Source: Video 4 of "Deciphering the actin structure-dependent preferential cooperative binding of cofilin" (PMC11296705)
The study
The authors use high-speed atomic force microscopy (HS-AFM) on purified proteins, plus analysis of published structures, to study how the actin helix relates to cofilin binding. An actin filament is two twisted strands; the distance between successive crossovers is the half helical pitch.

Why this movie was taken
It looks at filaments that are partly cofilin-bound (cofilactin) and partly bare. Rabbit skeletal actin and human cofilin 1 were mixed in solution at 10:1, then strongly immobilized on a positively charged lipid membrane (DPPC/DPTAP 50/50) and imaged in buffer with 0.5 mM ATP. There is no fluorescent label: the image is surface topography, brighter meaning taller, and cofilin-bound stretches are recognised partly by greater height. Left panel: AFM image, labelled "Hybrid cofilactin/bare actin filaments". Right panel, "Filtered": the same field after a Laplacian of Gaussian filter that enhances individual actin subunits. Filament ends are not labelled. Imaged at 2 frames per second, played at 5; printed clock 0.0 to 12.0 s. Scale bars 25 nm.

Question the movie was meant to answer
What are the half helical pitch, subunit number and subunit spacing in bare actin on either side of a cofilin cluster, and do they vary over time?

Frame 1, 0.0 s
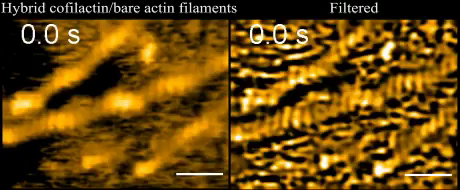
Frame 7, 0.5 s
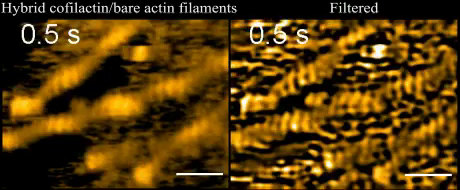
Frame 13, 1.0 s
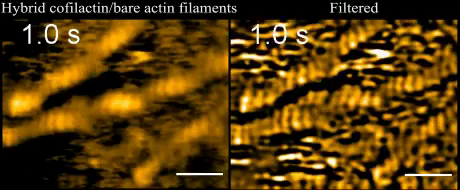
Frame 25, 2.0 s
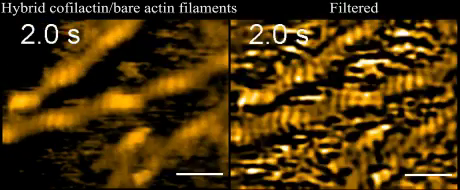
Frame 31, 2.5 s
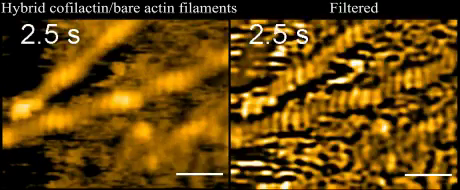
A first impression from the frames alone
Lasting one-sided shortening of the helix beside a probable cofilin cluster. In the frames, the tall crossover lies about 36 nm from one lower neighbour and about 29.5 nm from the other. The order holds at every time point and survives the field shift at 6.5-7.0 s. Stripes stay about 5-6 nm apart on both bare-looking neighbours, so I infer that the short side holds one or two fewer subunits per strand rather than compressed ones. Known cofilactin has a half pitch near 27 nm and bare actin near 36 nm. The short side sits between them, closer to cofilactin, next to a crossover that is not tall. It could be bare actin overtwisted in one direction. It could also be a stretch holding cofilin too sparse to raise the height, or a distance that includes part of the cluster itself.

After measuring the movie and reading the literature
Actin helix looks shorter beside one cofilin flank
On one filament, in 25 of 25 images over 12 seconds, the helix peaks lie about 30 nm apart on one side of a tall, probably cofilin-bound patch and about 37 nm apart on the other, which the source paper already plots for this same filament and the same group published in 2015.

Cofilin binds actin in clusters and overtwists the helix, bringing crossovers from about 36 to about 27 nm apart. The question is whether one flank of a small cluster is shortened too, and whether that is new.

Three limits come first. Cofilin is unlabelled, polarity is unmarked, and no bare filaments on this same strongly binding membrane were available as a control. And one measurement disagrees: when each crossover is placed midway between its troughs, the two sides are equal, 34.0 and 34.1 nm, with the expected order in only 8 of 25 images. Averaging of unequal neighbours would give much the same, so this does not decide.

By its peaks the observation holds. In 1 filament, 25 of 25 images show 36.9 nm on one side of the tall crossover and 30.1 on the other. Half-height midpoints and centroids also give 25 of 25. The short side carries fewer stripes, 4.4 against 6.2 intervals, and its far crossover is not tall. Subunits are missing rather than squeezed.

Other movies support part of this. In bare actin, 10 of 11 neighbouring pairs differ by less than 3 nm; one doubtful trace differs by 8.9. The half helix at a cluster edge is shortened in 2 of 2 cofilin movies measured: on average 32.5 nm against 38.8 for bare actin in Video 6, and 23-29 against 28-34 for its outer neighbour in Video 5. Neither shows both flanks, so one-sidedness was repeated in 0.

The cause is inferred. The short interval begins inside the tall crossover, so part of it is decorated, and cofilin on the underside would be invisible. The authors named the pointed end from the short side, so this movie cannot test direction.

None of it is new. Figure 5C profiles this filament, 37.9 against 25.5 nm, and Figure 6B follows both sides for 5.5 s; Figure 4 supplement 2 adds autocorrelation of both flanks. In 2015 the same group marked polarity with myosin heads and found 28.8 nm on the pointed side and 37.3 on the barbed side. Our values agree.

One small question remains. The paper reports longer subunit spacing on the short bare side. Here spacing is longest at the tall crossover, 6.8 nm, while the bare crossovers swap rank between panels. The extra length may belong to the decorated end, or to tip broadening. The finding is real by peak position, expected, and already in print.

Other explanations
1) The 30 nm interval includes part of the cluster. For: it starts inside the tall crossover, where stripe spacing is widest (6.8 nm in both panels), so it cannot be wholly bare. Against as sole cause: the paper estimates 2-4 cofilins against 9-11 for a full half helix, and the long side shares the cluster. As sole cause about 15%. 
2) Sparse cofilin, hidden on the underside of the short side: topography cannot exclude it and the authors only assume the underside. About 12%. 
3) Chance variation in bare actin: paper Table 3 puts 8.4% of bare half helices at 5.5 pairs or fewer, about 29 nm; 1 of 11 Video 2 pairs stayed unequal. About 10%. 
4) Apex displaced by the cofilin cap: the trough-midpoint result fits, but half-height and centroid positions keep 25/25. About 5%. 
5) Scan shear or drift: 25/25 across a field shift, both intervals on one nearly straight filament. Under 3%. Rivals overlap.

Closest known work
PMC11296705 (opened, source): same filament, measurement and interpretation; differs in plotting only to 5.5 s and counting more subunits. PMC4337605, Ngo 2015 (opened): nearest independent result, polarity set by tilted S1; pointed-side first neighbour 28.8 nm, barbed-side 37.3 nm, second neighbours normal. PMC7961102 (passages opened): simulations of the two unlike cluster boundaries, about severing. PMC4740740 (abstract only): cofilin-actin fusion affects several neighbouring subunits. Nothing is left as new except a 12 s duration and the question about where the longer spacing sits.

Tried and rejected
Trough-to-trough and trough-midpoint positions: asymmetry vanishes; kept as a contrary measurement that does not discriminate. Leftmost half helix (apparent 25-26 nm) as internal control: clipped at the image edge. Free tracing lost the filament at 5.5-6.5 and 11-12 s; replaced by a common path with per-image offset. First Video 2 tracing followed borders; retraced with a border mask. Upper filament with a tall end (paper HHP3/HHP4): 25.5-29 nm beside the tall end at 0-3 s, 31.5 nm at 3.5 s; the outer interval was found in 4 of 8 images, 33-37 nm in three and 20 nm in one. Video 5 right flank: contaminated by a merging filament. First Video 6 run crashed on blank frames, redone.

